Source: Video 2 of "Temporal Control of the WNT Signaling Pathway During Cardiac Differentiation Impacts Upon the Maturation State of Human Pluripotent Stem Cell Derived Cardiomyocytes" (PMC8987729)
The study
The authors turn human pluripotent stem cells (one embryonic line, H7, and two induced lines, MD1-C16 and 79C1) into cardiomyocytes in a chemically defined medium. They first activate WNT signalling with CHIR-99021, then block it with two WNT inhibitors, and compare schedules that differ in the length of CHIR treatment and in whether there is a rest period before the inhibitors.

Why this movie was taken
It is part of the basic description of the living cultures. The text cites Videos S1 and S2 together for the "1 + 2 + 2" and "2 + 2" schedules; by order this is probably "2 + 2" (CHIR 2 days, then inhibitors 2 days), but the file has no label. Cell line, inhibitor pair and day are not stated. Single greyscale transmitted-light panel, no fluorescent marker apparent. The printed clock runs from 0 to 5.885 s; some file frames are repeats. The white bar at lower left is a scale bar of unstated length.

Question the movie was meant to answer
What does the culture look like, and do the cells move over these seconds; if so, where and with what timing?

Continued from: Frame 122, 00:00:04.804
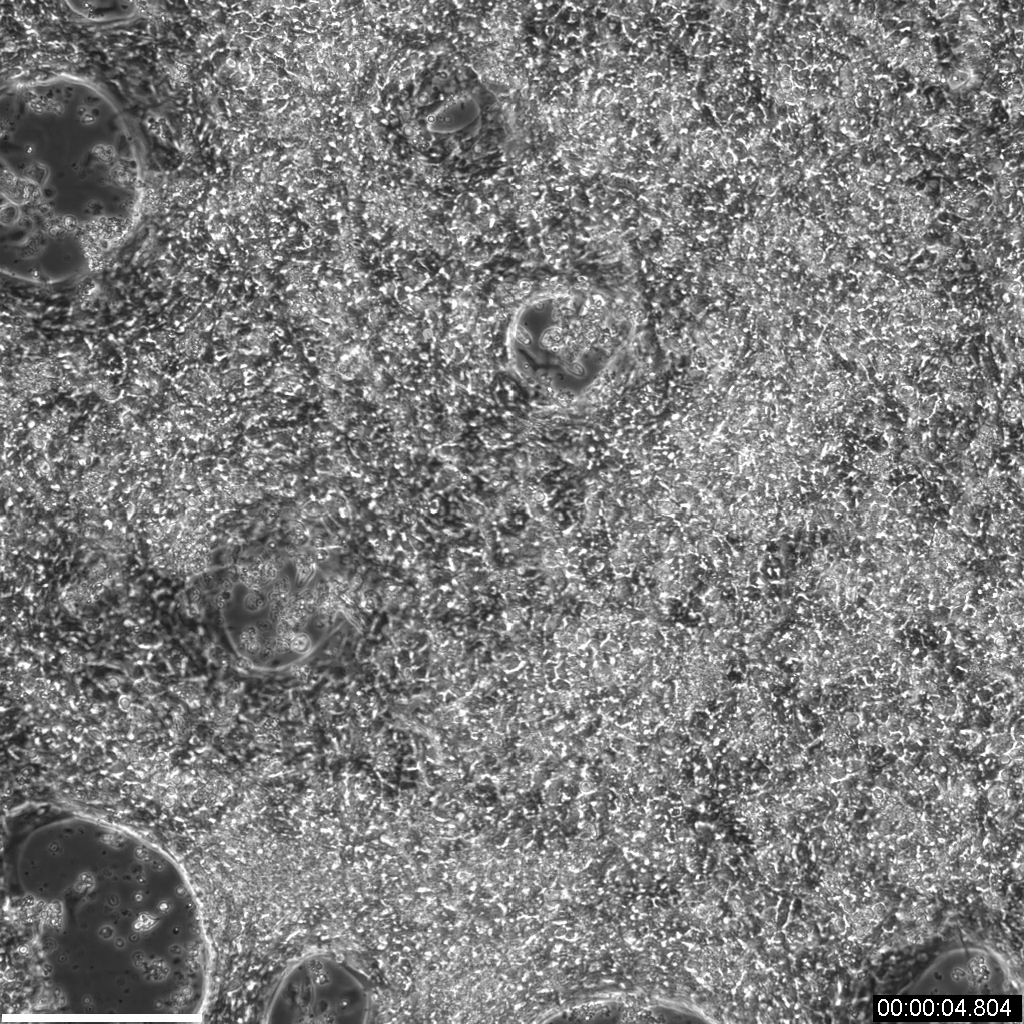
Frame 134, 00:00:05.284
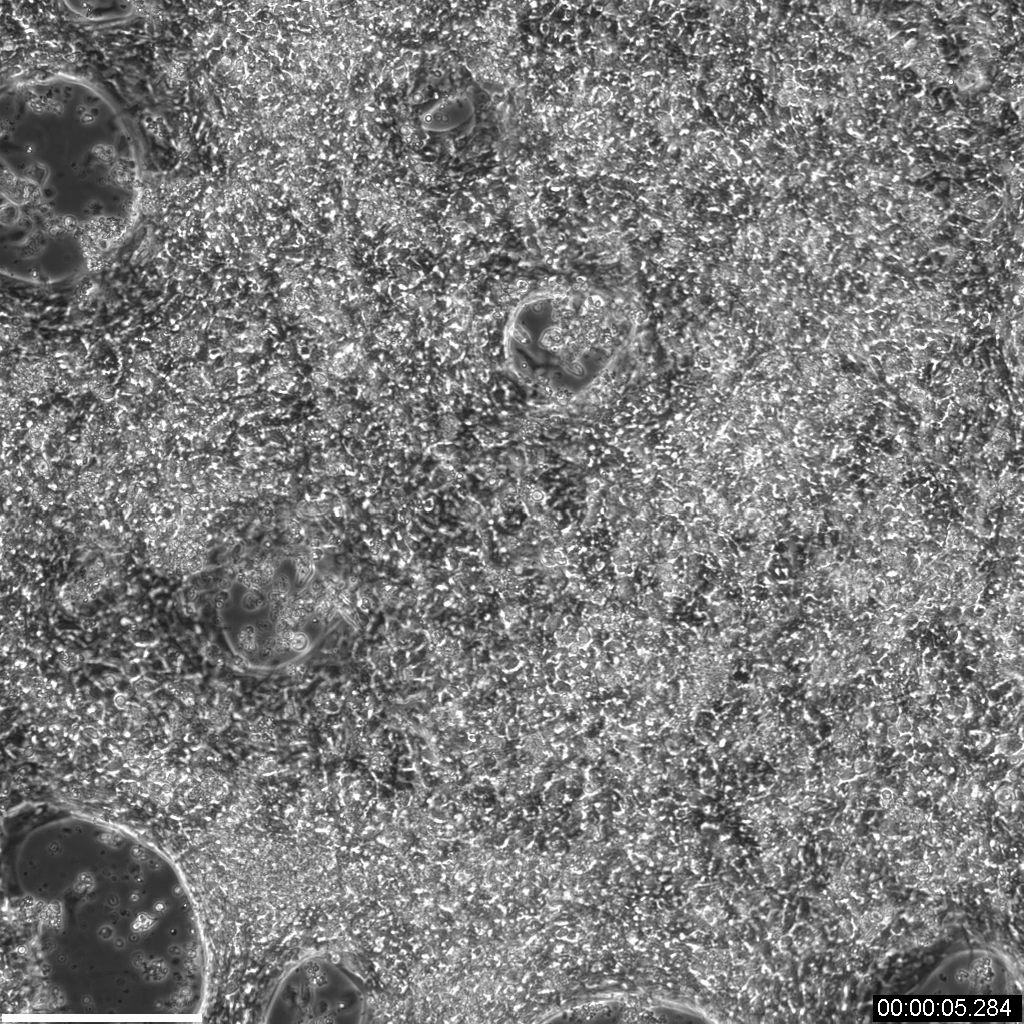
The sixth wave ends beside the large gaps, and the far side fires a seventh stroke. Cells at the central gap are back by about 4.92 s. Cells beside the large gaps turn at about 4.84 s, and their slow return lasts until about 5.2 s. Debris in the large gaps stays put.

Far-side cells are at rest from about 4.80 to 5.00 s, set off at about 5.04 s and are at full displacement by 5.28 s, when cells at the central gap have covered about a third of their stroke. The start comes about 0.84 s after the sixth, and six cycles from the first far-side peak to the seventh take about 4.96 s, or 73 per minute. That steadiness suits an intrinsic cardiomyocyte pacemaker, although motion alone cannot locate it. As in every beat, the far half is stretched before it shortens, so the pull still seems to start beyond the field.

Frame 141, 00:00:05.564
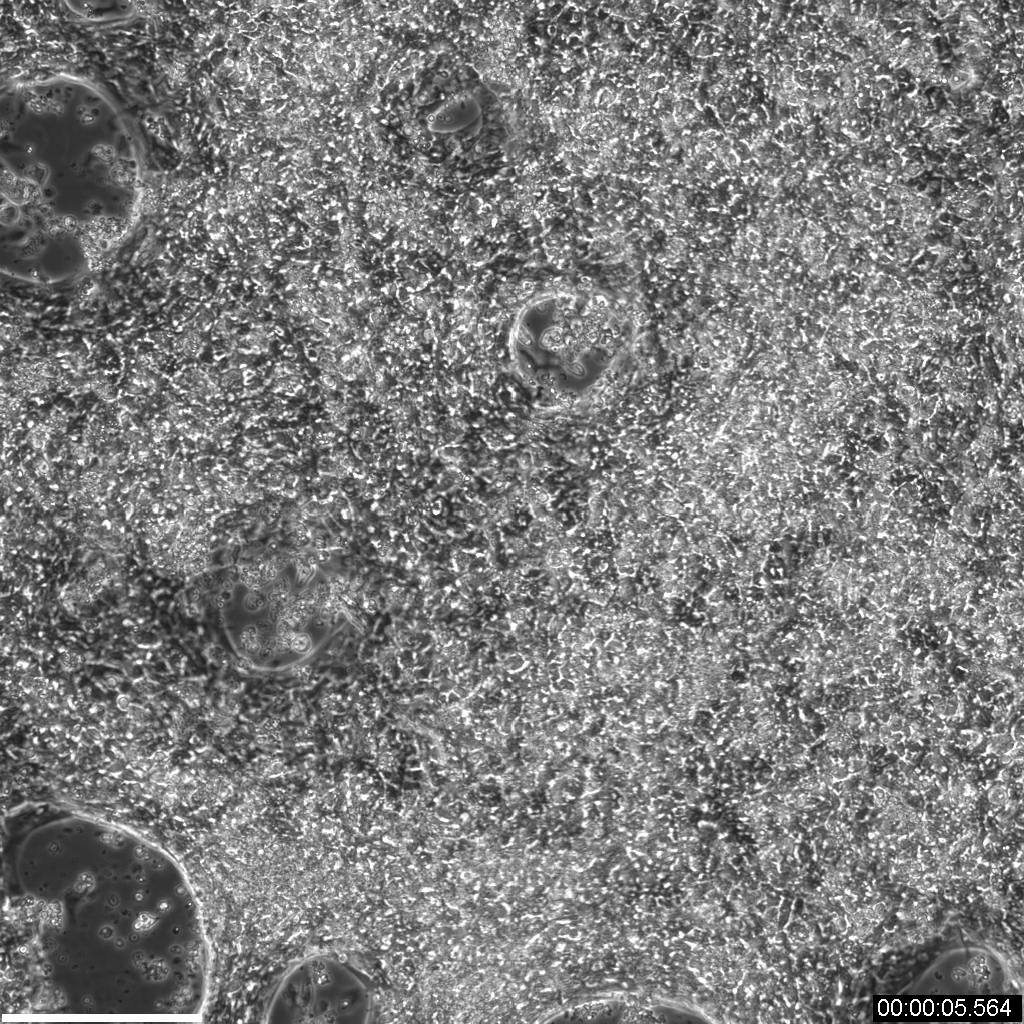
The seventh wave crosses the sheet, so the inner response has now followed all seven far-side strokes without a skipped beat. Far-side cells turn at about 5.28 s and are nearly home by 5.56 s. Both rims of the central gap are carried outward and turn at about 5.4 to 5.48 s, 0.2 s after the far side; at 5.56 s cells nearer the large gaps are just turning, and those beside the gaps are still moving outward. Debris in the large gaps stays put.

The constant lag still favours one impulse passing inward, probably through gap junctions. Stretch offers another link, because each region is stretched by 2 to 3% just before it shortens. In mouse cardiomyocyte cultures, 5% stretch briefly raised the beat rate; blocking contraction with blebbistatin weakened that response, whereas streptomycin, which blocks stretch-activated channels, did not (PMC9541716). A mechanical trigger is therefore conceivable here without those channels. Blocking contraction while imaging calcium would separate the two.

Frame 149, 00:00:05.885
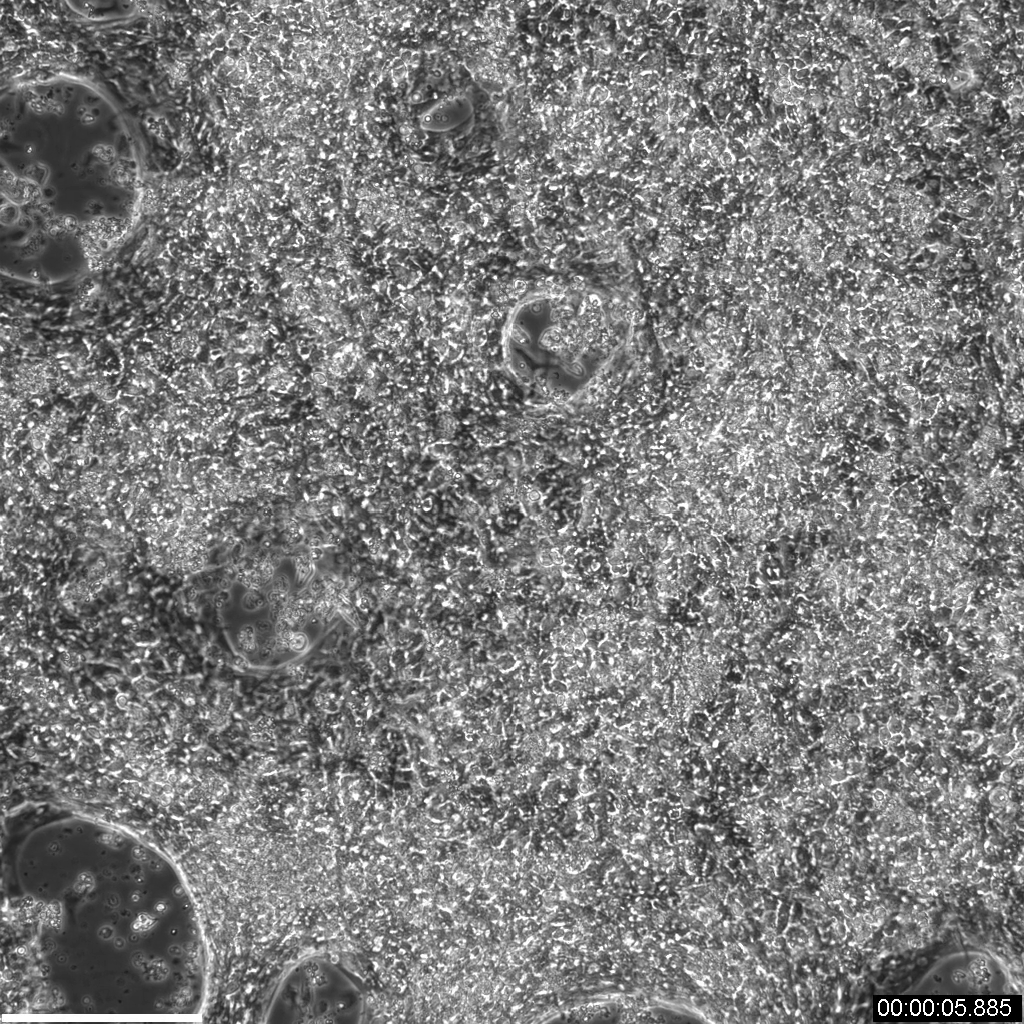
The seventh wave fades out beside the large gaps while the far side is just beginning an eighth stroke. Both rims of the central gap slide back toward the large gaps and are home by about 5.72 s; the cells on its floor and the debris in the large gaps hardly move. Cells beside the large gaps turn at about 5.68 s and are still easing back at 5.885 s. Far-side cells rest from about 5.64 to 5.80 s and by 5.885 s have again started outward, by a small fraction of their stroke, about 0.84 s after the seventh began.

Over these seven beats the far side moves first, the centre follows about 0.2 s later and the large-gap side about 0.36 s later, at roughly 72 beats per minute, with each region relaxing fully before its next stroke. This best fits spontaneously paced, coupled cardiomyocytes through which a slow wave of contraction travels, with adhesions and matrix pulling along less contractile tissue. Still open are where the pacemaker lies, which cells are contractile, and how much of the lag is electrical; calcium or voltage imaging would be needed.

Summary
The sheet beats. In each cycle a wave of contraction enters from the far side, away from the two large gaps, and travels inward, best explained by spontaneously active, coupled cardiomyocytes. In such cells, an action potential admits calcium, stores release more and sarcomeres shorten; calcium removal then permits relaxation. Junctions and matrix spread the force, so moving cells need not all be muscle.

Each region is first drawn toward the far side, stretched by 2 to 3%, and then turns back as the wave reaches it; the far half shortens by up to about 3% below resting length. Far-side cells peak at about 0.32, 1.16, 1.96, 2.80, 3.64, 4.48 and 5.28 s, the centre about 0.2 s later, and cells beside the large gaps about 0.36 s later and with only a third of the movement. Relaxation follows the same order, fast and then slow. Each region rests in turn, but the whole sheet is never still at once. Seven waves cross in the 5.885 s described, and an eighth is starting as they end. The cycle is 0.83 s, or 72 beats per minute, with no more variation than the recording step. The file itself continues to 14.81 s, with 18 far-side strokes at the same rate and size, which argues against contracture or progressive detachment.

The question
The movie clearly shows a dense, nearly continuous sheet with rounded gaps, and that its cells move rhythmically. They move along one main axis, toward the far side and back, with a delay that grows smoothly across the sheet. Debris in the large gaps and cells on the central gap's floor barely move, excluding stage drift. The far edge is stretched before it shortens, so the beat probably starts beyond the field. Pacemaker position, conduction and contractile identity remain inferred. The companion movie also beats, somewhat more slowly (roughly 60 per minute), with neighbouring regions moving in different directions. Neither the unlabelled file nor that comparison can confirm the "2 + 2" schedule or say what the schedules do.

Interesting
1. The wave takes about 0.4 s to cross the field. Published waves in stem-cell cardiomyocyte sheets run at 14 to 120 mm per second (PMC13628578, PMC5339708), which would need a field 6 mm or more wide; the small cells suggest far less. Weak coupling is possible, as are mechanical delay, graded contraction speed or stretch triggering. I am confident of the order and lag, not of the cause. Calcium or voltage imaging, with contraction blocked by blebbistatin, would separate electrical from mechanical links.

2. The central gap is carried bodily: both rims move together past nearly stationary cells on its floor and return each beat. The rims seem loosely attached to the dish. The sliding is clear; the rim's composition is unknown. Traction-force imaging, with staining for troponin, vimentin and focal adhesions, would test this.

3. Tissue beside the two large gaps is stretched by each wave but hardly shortens afterwards. It may hold few cardiomyocytes, or be held by firm attachment near the rims. The weak shortening is measured; its cause is a guess. Troponin staining of the same field would show whether muscle thins out there.

